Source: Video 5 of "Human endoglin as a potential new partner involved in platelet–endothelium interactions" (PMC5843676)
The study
The authors ask whether endoglin, a receptor on endothelial cells, can act as an adhesion molecule for platelets, using coated surfaces, cell monolayers, patient platelets and mice.

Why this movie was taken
It belongs to a set of three flow assays on channels coated with BSA (nonspecific control), fibrinogen (a known platelet-adhesive protein; this movie) or the extracellular domain of endoglin. Washed human platelets were labelled with calcein (green fluorescence, marks whole platelets), perfused into a BioFlux microfluidic channel, left 10 min without flow, then exposed to 2 dynes/cm2 for 2 min. Single view, fluorescence microscopy, 10x magnification; flow runs left to right. No clock or scale bar is visible in the frames supplied, and the frame interval is not stated.

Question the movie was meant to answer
How do platelets on this coating behave when exposed to flow?

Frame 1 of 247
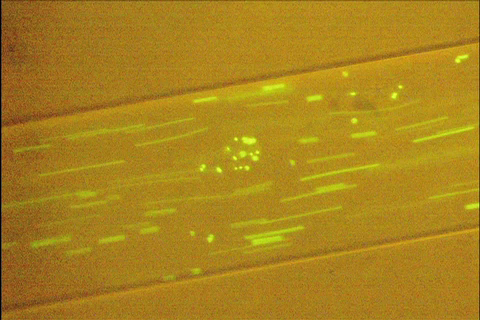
Platelets, small anucleate blood cells, are being tested for whether they can hold onto a coated wall against flowing fluid. This coating is probably fibrinogen, though the frames cannot confirm it. In other work, the platelet integrin αIIbβ3 binds surface-immobilised fibrinogen even on resting platelets. The bonds then signal inward, remodelling actin, spreading the cell and strengthening its grip. The 10 min without flow gives platelets time to settle and form such bonds, and the 2 dynes/cm2 flow then pulls on them. Calcein fills the cytoplasm, so it shows where platelets are, not whether their integrins are active.

Flow is already on, and the platelets are in two states. Many are carried along the channel, drawn into streaks parallel to its walls during a single exposure. Streak lengths differ, as expected when platelets nearer a surface travel more slowly. A smaller set stays compact in that same exposure: a loose cluster of about a dozen mid-channel, plus scattered singles and pairs. These were essentially stationary and are probably attached. The larger bright bodies may be small aggregates or touching platelets, which 10x cannot separate. One frame cannot distinguish firm adhesion from a brief pause or slow rolling; the test is whether these same platelets keep their places.

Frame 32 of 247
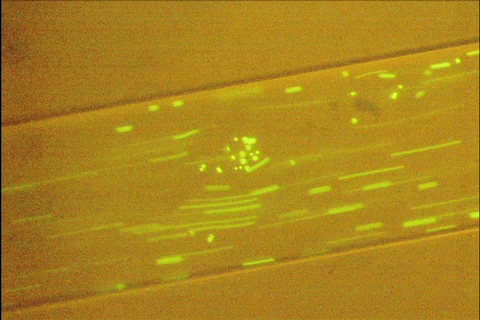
The attached platelets are resisting the flow. The mid-channel cluster, the scattered singles and the pair below it all keep their places while others sweep past, so brief pausing is now unlikely for them. Their grip could be αIIbβ3 on fibrinogen, but the movie cannot identify the bond.

The cluster also slows newcomers. Two platelets appear to arrive from upstream, brake sharply at its edge and creep through it, now lying as extra bodies between the original members. This probably reflects short-lived contacts with held platelets or the coating, although sheltered, slower fluid could contribute. They are still moving, so they are not yet recruited. Another platelet's path bends around the cluster, suggesting that it obstructs the flow.

Slowness alone is not adhesion: platelets near the side walls drift steadily without stopping. These trackable cells move right to left, opposite to the stated flow direction, so the view may be reversed.

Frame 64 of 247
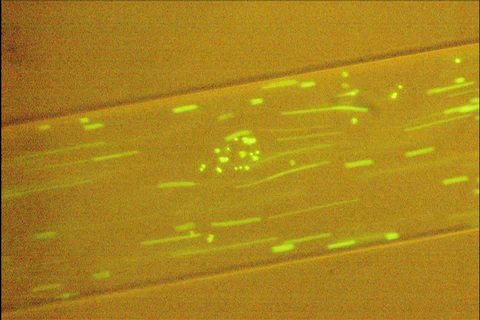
The anchored platelets keep their grip, with one exception, and the number held barely changes. Most of the cluster, the pairs and the scattered singles stay put without visible rolling or streaming away, as expected if each is held by many bonds sharing the load.

The newcomers in the cluster continue to creep: two bodies now sit further downstream, among its trailing members, consistent with the earlier reading that they were slowed rather than captured. One ran into a small held member, merged with it in the image, and has probably pushed it along. The member's original place is now empty, and a small body trails the newcomer more than one small-body width downstream of it. Contact can therefore dislodge a weakly held platelet.

Passing platelets curve around both sides of the cluster, strengthening the case for an obstruction. Such wide detours around thin, separate platelets suggest that some may be bound to unlabelled material, perhaps aggregated protein or debris, rather than directly to the coating. Most arrivals pass without sticking, so holding existing platelets is clearer here than capturing new ones.

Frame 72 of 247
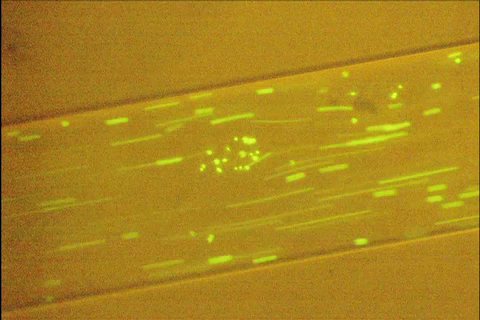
The held platelets still resist the flow with no visible loss. The cluster's fixed members, the singles upstream and the pair below it keep their places, so the bonds, whatever receptor forms them, continue to carry the load.

The two newcomers remain mobile. Each creeps a little further downstream through the cluster, covering roughly a tenth of the distance of nearby platelets in the stream. Such slow travel fits brief bonds breaking and re-forming, although sheltered flow or dragging along the surface could also explain it. As one moves on, a small platelet separates behind it and now barely moves. It lies nearly two of its own widths downstream of where the small member first sat, and nothing remains at that first place. This is probably the same platelet, pushed along and now gripping again as the newcomer leaves it behind.

Another platelet that was skirting the cluster has moved past and rejoined the stream. Contact or near contact is therefore not enough for capture. A fixed dark patch among the upstream singles may be unlabelled material, but its identity is unknown.

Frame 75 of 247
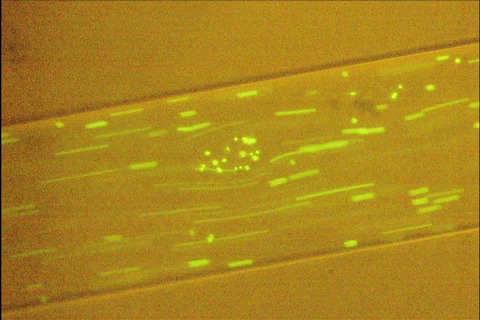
The attached platelets keep holding against the flow, while the cluster again fails to recruit a passing cell. A platelet that was entering the upstream edge of the cluster is probably the one now leaving a thin trail along its flank, between the held members and toward the downstream end, without stopping. Its stay was perhaps too short for enough bonds to form, or it passed slightly above the held cells; a single focal plane cannot separate these. If it did pass through, the cluster is more likely a porous obstacle than a solid mass. Other paths still curve sharply ahead of it.

The two slowed newcomers creep on slightly, still far behind the stream, so they are neither released nor firmly held. Another platelet sweeps close by the attached pair without visibly dislodging it. Upstream singles also stay put, while a few nearby platelets drift slowly but steadily, consistent with travel near a surface rather than adhesion.

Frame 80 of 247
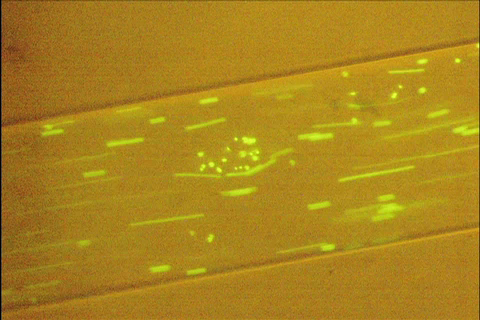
The attached platelets hold on while flow is steered around them. One passing platelet, which was upstream of the cluster in the last note, bends sharply at its leading edge and follows its flank, tracing just outside the outermost held members; another leaves just downstream on nearly the same line. Neither stops. Paths that hug the edge this closely favour an obstacle taller than separate platelets, probably bound material the dye does not show, and weaken my suggestion that the cluster is porous: the earlier trail may also have run along its flank or above it.

The two slowed newcomers creep on at about a tenth of the speed of nearby platelets, neither arrested nor released. A single upstream platelet, a lone one beside the deflected stream and the pair below all stay put as others pass close by. Adhesion therefore withstands near contacts, but I see no new firm capture.

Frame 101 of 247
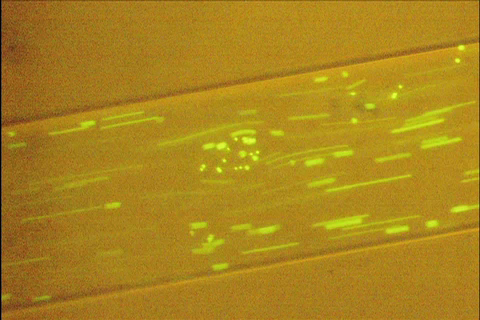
The cluster has let its two slowed platelets go, so they were delayed, not captured. Over this interval each crept past the trailing held members, stretched into a short streak as it gained speed, and left downstream, one after the other. This release at the cluster's edge suggests that weak contacts or sheltered flow within the cluster had held them back; lasting bonds to the coating should have kept them there.

A similar delay has begun again. A bright body, probably two platelets travelling together, reached the upstream edge, slowed while passing along or over the outermost held members, and now appears as two short streaks among them. They move at roughly a third of their approach speed, so they are not attached.

The held members that were touched or overrun stayed put, as did the lone upstream platelet and the pair below while several cells passed close by. Grip therefore persists among platelets already anchored, but I still see no firm capture from flow.

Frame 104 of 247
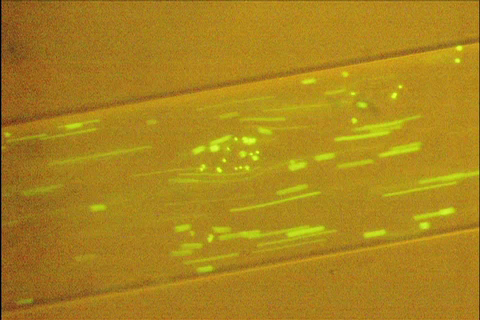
The delayed platelets are still moving, so the cluster has slowed another group but has not yet captured any of it. The two I saw creeping among the held members shift further toward the downstream edge, with the leading one now reaching it and travelling a little faster than the one behind. A third platelet curves along the cluster's outer flank at more than twice their pace and is catching up. Speed rising toward the outside fits sheltered flow near the obstacle, although brief bonds could also slow the inner two.

Other paths bend tightly around the opposite flank, again consistent with flow passing around an obstruction. The cluster's fixed members, most upstream singles and the pair below keep their places; a platelet that had overlapped the pair moves off without dislodging it. A slow body beside the dark patch also shifts, so it is not firmly attached. Holding persists, with no new capture.

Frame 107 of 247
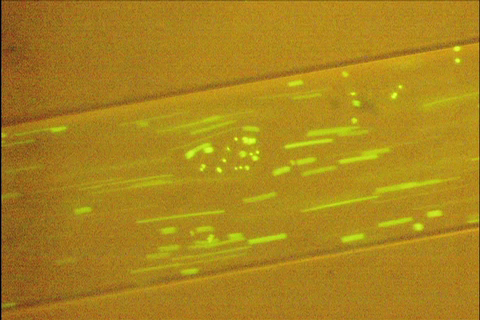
The cluster still delays passing platelets without capturing them. Of the two slowed inside it, the leading one is now at the downstream edge, moving at about half the speed of platelets approaching nearby, while the one behind manages only about a third. The faster platelet from the outer flank has passed the rear one and now lies almost end to end with the leader, as expected if streamlines close in behind an obstacle. Because they are so close, who is where is only probable. The rear one's slower pace could reflect brief bonds or deeper shelter.

On the opposite approach, a fresh arrival bends around the flank without stopping. Just upstream, a tiny platelet stays fixed as one larger body slides off it and another closes in, so even an isolated cell withstands near contact. The cluster's fixed members and the pair below hold too. The slow body beside the dark patch continues to drift downstream, supporting the view that it is not firmly attached.

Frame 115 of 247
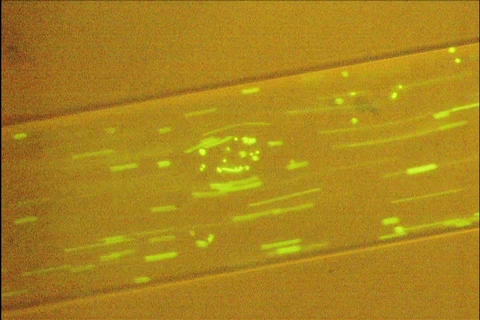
The cluster has captured a platelet from flow. The rear delayed platelet crept on by about one body width at each step, then stopped at the downstream edge, in a place that was empty before it came. It now holds still while neighbours travel on and the leading delayed platelet and its faster companion stream away. Enough bonds probably formed during its slow passage to stop it, helped by the shelter behind the obstacle; the movie cannot show whether they reach the coating or unlabelled material.

New arrivals trace the obstacle's outline. One creeps along the row of held members on the side facing the pair, joining them into a curved streak shorter than those just outside; another arcs around the opposite flank and turns inward behind it. The held members stay fixed.

Below, a platelet slows to a nearly round body as it passes the attached pair, but is still moving. The slow body has drifted past the dark patch, confirming it was unattached. Far upstream, a body hugging the side wall creeps slowly past a fixed neighbour; it has been moving without a pause since it came into view, so it was never held.

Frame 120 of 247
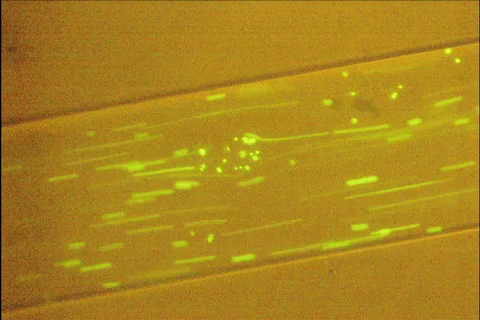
The cluster keeps one of the platelets it slowed but releases another. The compact body that stopped at the downstream edge has kept its place as others slid past, so its capture is holding.

The one creeping along the row of held members facing the pair travelled at a steady pace, passed the last of them and then sped up more than twofold, appearing as a long streak just downstream. Such an abrupt rise fits leaving slow fluid beside an obstacle, although the breaking of a last weak bond would look similar.

At the upstream corner, one platelet slides slowly over or around the held pair, while a faster one bends sharply on reaching it; neither moves it. Below, the slowed platelet clears the attached pair and moves on, leaving it in place. The far-upstream body near the wall keeps creeping past a fixed neighbour. Adjacent platelets can therefore differ completely, one held and one never stopping.

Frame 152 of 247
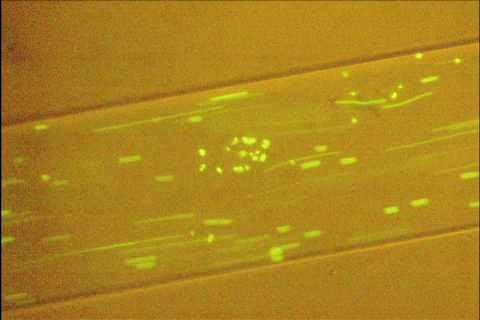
A held platelet has been lost from the cluster. The small inner member, which an earlier visitor had pushed to a new place, held there for a while, then slid downstream over a few successive images, stretched slightly and was gone. No platelet visibly struck it at that moment, so its remaining bonds probably failed under the pull of flow alone. The compact body at the downstream edge holds even after a streak passed against it, as do the pair and upstream singles.

The cluster is also braking another set of platelets, more sharply than before. They approached as short streaks and now appear as compact bodies at the upstream corner, just inside the leading edge and among the held row facing the pair. Slow fluid before an obstacle or newly formed bonds could explain this; only persistence would show attachment.

Another path bends beside the dark patch, making an unlabelled obstruction there more likely. The far-upstream body keeps creeping past its fixed neighbour, speeding up slightly, while two platelets drift slowly and steadily together beside the opposite side wall. Thus, prolonged proximity to a surface does not guarantee firm adhesion.

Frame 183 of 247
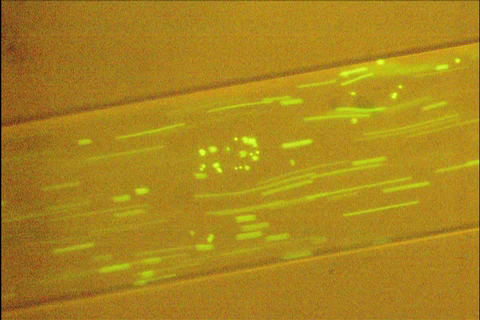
The cluster makes a second capture while releasing or still delaying the other arrivals. The body that braked at the upstream corner had two lobes, probably two platelets. One lobe came to rest against the downstream-trailing leading row, at a spot that was empty in earlier images except for passing visitors, and has not moved since. The other slid along that row and now lies deep in the cluster. Firm bonds to the coating, to unlabelled material or to the held platelet beside it could explain the arrest.

The arrival just inside the leading edge moved along the row facing the pair and overlaps a held member near the downstream end. It and the sliding lobe cover only about a third to two-fifths of the distance travelled by the two platelets drifting beside the opposite wall. The third, in the row itself, slipped downstream and left, exposing the tiny fixed platelets it had covered.

Most visitors therefore still form no durable bond; sheltered flow or brief bonds would both explain their delay. The compact downstream body, most upstream singles and the pair below hold as passing traffic grows denser. One small upstream platelet is masked by a streak. The far-upstream body near the wall still creeps, showing no tightening grip.

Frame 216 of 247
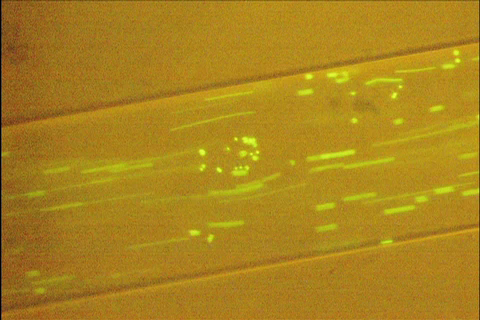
The platelets already anchored still carry the load, and the two gained from flow hold with them: the compact body at the cluster's downstream edge and the small one added to its leading corner. Meanwhile the cluster releases its delayed visitors again. The two that were creeping at the last note have left, uncovering the held member that one of them overlapped. Other arrivals passed along the row facing the pair and left, and another now skirts that row. The upstream singles and the pair below all held, so their bonds outlast the pull of flow and repeated near contacts.

Another candidate for capture has appeared: a platelet far upstream near the side wall braked progressively, each step several times shorter than its first, and now sits beside a fixed neighbour. Accumulating bonds to the coating or neighbour could do this, but slow fluid near the wall could too, and it has not yet proved stationary.

By contrast, the wall-side body that was creeping earlier has probably drifted downstream past the dark patch, supporting weak or no attachment.

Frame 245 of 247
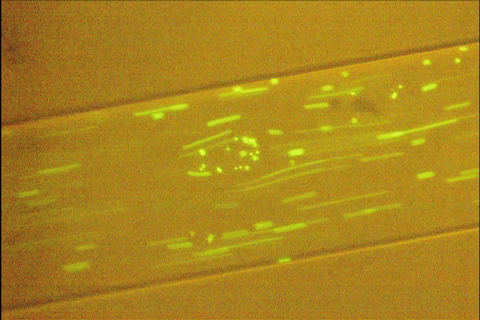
The latest candidate for capture never gripped. The platelet that had braked beside its fixed neighbour near the upstream side wall crept steadily away, faster in the second half of the interval, and is now well downstream of it; slow near-wall fluid or brief bonds fit better than accumulating adhesion. Another slow body beside the dark patch nearly halted, then slid past a fixed single and gained speed, dislodging nothing.

The anchored platelets still hold as the movie ends: the cluster with its small row, the two members it gained from flow, the upstream singles and the pair below, whose smaller member is again distinct now that nothing overlaps it. One more visitor skirted the row and left, while another is probably slowing upstream of the cluster.

Platelets already anchored thus resist this flow, and capture from the stream is rare: two cases, both at the cluster. Attributing the hold to αIIbβ3 on fibrinogen would need receptor blockade and a count before flow, particularly if unlabelled material anchors the cluster.

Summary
Platelets here are pulled by flow against whatever holds them to the wall, either the coating or unlabelled material bound to it. Flow was already on in frame 1, with about 22 compact bodies held: a mid-channel cluster, upstream singles and a pair nearer the opposite side wall. All but one are still held at frame 245.

Most arrivals passed. Many slowed in or beside the cluster and then left (two over frames 9–94, more around frames 104–121 and 152–193), fitting sheltered flow or brief bonds.

The cluster gained two platelets and lost one. One delayed platelet crept to the downstream edge and stopped there between frames 107 and 113. One lobe of a two-lobed arrival stopped at the upstream corner by about frame 161–167. Both stayed to the end. A small inner member was probably pushed nearly two of its own widths downstream by a creeping visitor (frames 41–73), held at its new place to about frame 127, then slid away and was gone by about 142.

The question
Partly answered. Platelets already attached almost all resist this flow, while those arriving are usually delayed and released rather than captured.

Holding alone does not show that the coating is adhesive. In the study's BSA movie (matched by file number), about 21 small scattered platelets were held in a field of similar width, and all stayed. In the endoglin movie about 110 were held, also nearly all to the end. This channel therefore holds about as many bodies as BSA, though they are brighter and more clustered. Each is a single field, platelet supply was not matched by eye, and I cannot exclude a mislabelled file or an unusual field.

The retained fraction cannot be measured, because no pre-flow frame shows how many had settled or washed away. The frames do not confirm fibrinogen, identify the bond, or show whether the cluster sits on the coating itself; that needs replicate fields and receptor blockade. Each camera image is shown for about three frames and the interval is unknown, so rates in seconds cannot be given. Trackable platelets move right to left here and in both comparison movies, opposite to the stated direction, so the whole set is probably shown reversed.

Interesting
First, platelets curve widely around the cluster and beside the dark patch (frames 75, 104, 152 and 245). Unlabelled protein aggregate or debris may anchor the cluster and shelter it, which could make adhesion look stronger. Obstruction is likely; its identity is unknown. Phase contrast, labelled fibrinogen and confocal height scans would test this.

Second, both captures lie at the cluster's edges, one in its lee and one against its leading row, and the one loss followed a push by a visitor. Slow fluid and held neighbours may favour bonding there, while a disturbed hold may be weaker afterwards. Confidence is low with so few cases. Many fields, high-speed tracking and αIIbβ3 blockade would help.

Third, many held bodies look smaller than slow drifting ones. They could be single platelets or fragments, with the drifters being aggregates; focus and motion blur could also explain it. Confidence is low. Higher magnification with CD41 and actin staining would separate these and reveal any spreading.

